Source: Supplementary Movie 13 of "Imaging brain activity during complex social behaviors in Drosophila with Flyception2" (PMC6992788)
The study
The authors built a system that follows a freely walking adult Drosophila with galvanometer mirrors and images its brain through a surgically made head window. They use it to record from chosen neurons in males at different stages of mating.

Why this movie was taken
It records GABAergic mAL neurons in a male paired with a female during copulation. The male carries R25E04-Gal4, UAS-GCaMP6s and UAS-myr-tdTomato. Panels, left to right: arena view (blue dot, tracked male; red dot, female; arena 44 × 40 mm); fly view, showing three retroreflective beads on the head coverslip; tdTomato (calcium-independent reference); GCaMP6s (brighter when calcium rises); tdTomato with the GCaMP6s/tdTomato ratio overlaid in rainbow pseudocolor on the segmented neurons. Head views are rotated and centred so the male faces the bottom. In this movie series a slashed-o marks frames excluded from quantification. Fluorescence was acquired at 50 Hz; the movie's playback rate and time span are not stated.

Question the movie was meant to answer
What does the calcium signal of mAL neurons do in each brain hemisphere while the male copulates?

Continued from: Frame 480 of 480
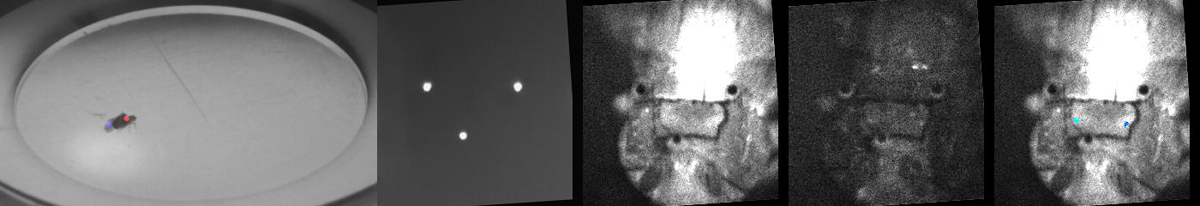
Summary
In other work, GABAergic mAL neurons are activated by male and female pheromone receptors on the legs and inhibit P1 neurons that promote courtship, so they act as a brake on male arousal [PMC4695383]. Here the male and female stay together in one spot from frame 1 to 480, which fits copulation, although genital coupling is not resolved. The cluster on the male's right (if the view is not mirrored) shows a mostly intermediate GCaMP6s/tdTomato ratio and the left a low one. The fast ratio flicker, including the excursions near 28, 49, 129, 227 and 364, is essentially unrelated from one frame to the next and between sides, which fits detection noise. Beneath it, averaged GCaMP6s shows one slow change: the left spot dims by about a fifth at about frames 112–123, stays low to about 260, recovers fully by about 290, and declines again to 480. The right changes far less, and myr-tdTomato stays in place. Frames 160, 179, 223, 247, 255, 456 and 474 are excluded. Frame spacing is unknown, so durations cannot be given.

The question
During apparent copulation, the mAL calcium signal behaves differently in the two hemispheres. On the male's left it falls, recovers and falls again (compare frames 1–110, 123–260, 284–304 and 446–480), by about a fifth of the GCaMP6s signal above its surroundings; the ratio and the segmented area follow. On his right it is nearly steady, at most drifting down by about a tenth after 389. Neither side rises lastingly above its starting level, and no clear response is shared by both. The movie answers the question partly. A large sustained rise would have been seen, since another recording of the series, with a male beside a female, shows the ratio climbing and staying high. Weak or fast activity could be missed, and without a pre-mating baseline the starting level could be rest, suppression or constant activity.

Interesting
1. The left mAL signal changes slowly on its own. It could reflect one-sided sensory input, for instance a foreleg gaining or losing contact with the female, or local inhibition. Confidence is high that GCaMP6s changed at this one spot and moderate that calcium did, because a small local shift of focus could contribute and the ratio also wanders slowly in a walking male carrying calcium-insensitive GFP. Repeat with GFP in copulating males, film the legs, and remove one foreleg.

2. The right-left ratio offset persists throughout but is not good evidence of unequal firing: GCaMP6s is about equal on the two sides, while the tdTomato reference is roughly a fifth brighter on the left, in a bright rim of the window. Confidence is high that the reference accounts for most of it. Subtract local background and compare several males.

3. Prolonged contact brings no visible mAL surge. Copulatory posture may keep the foreleg taste receptors off the female, or the pathway may be adapted or gated by mating state. Confidence is moderate for the absence of a large surge and low for the mechanism. Record the same male before, during and after mating, and apply pheromone to his legs during copulation.

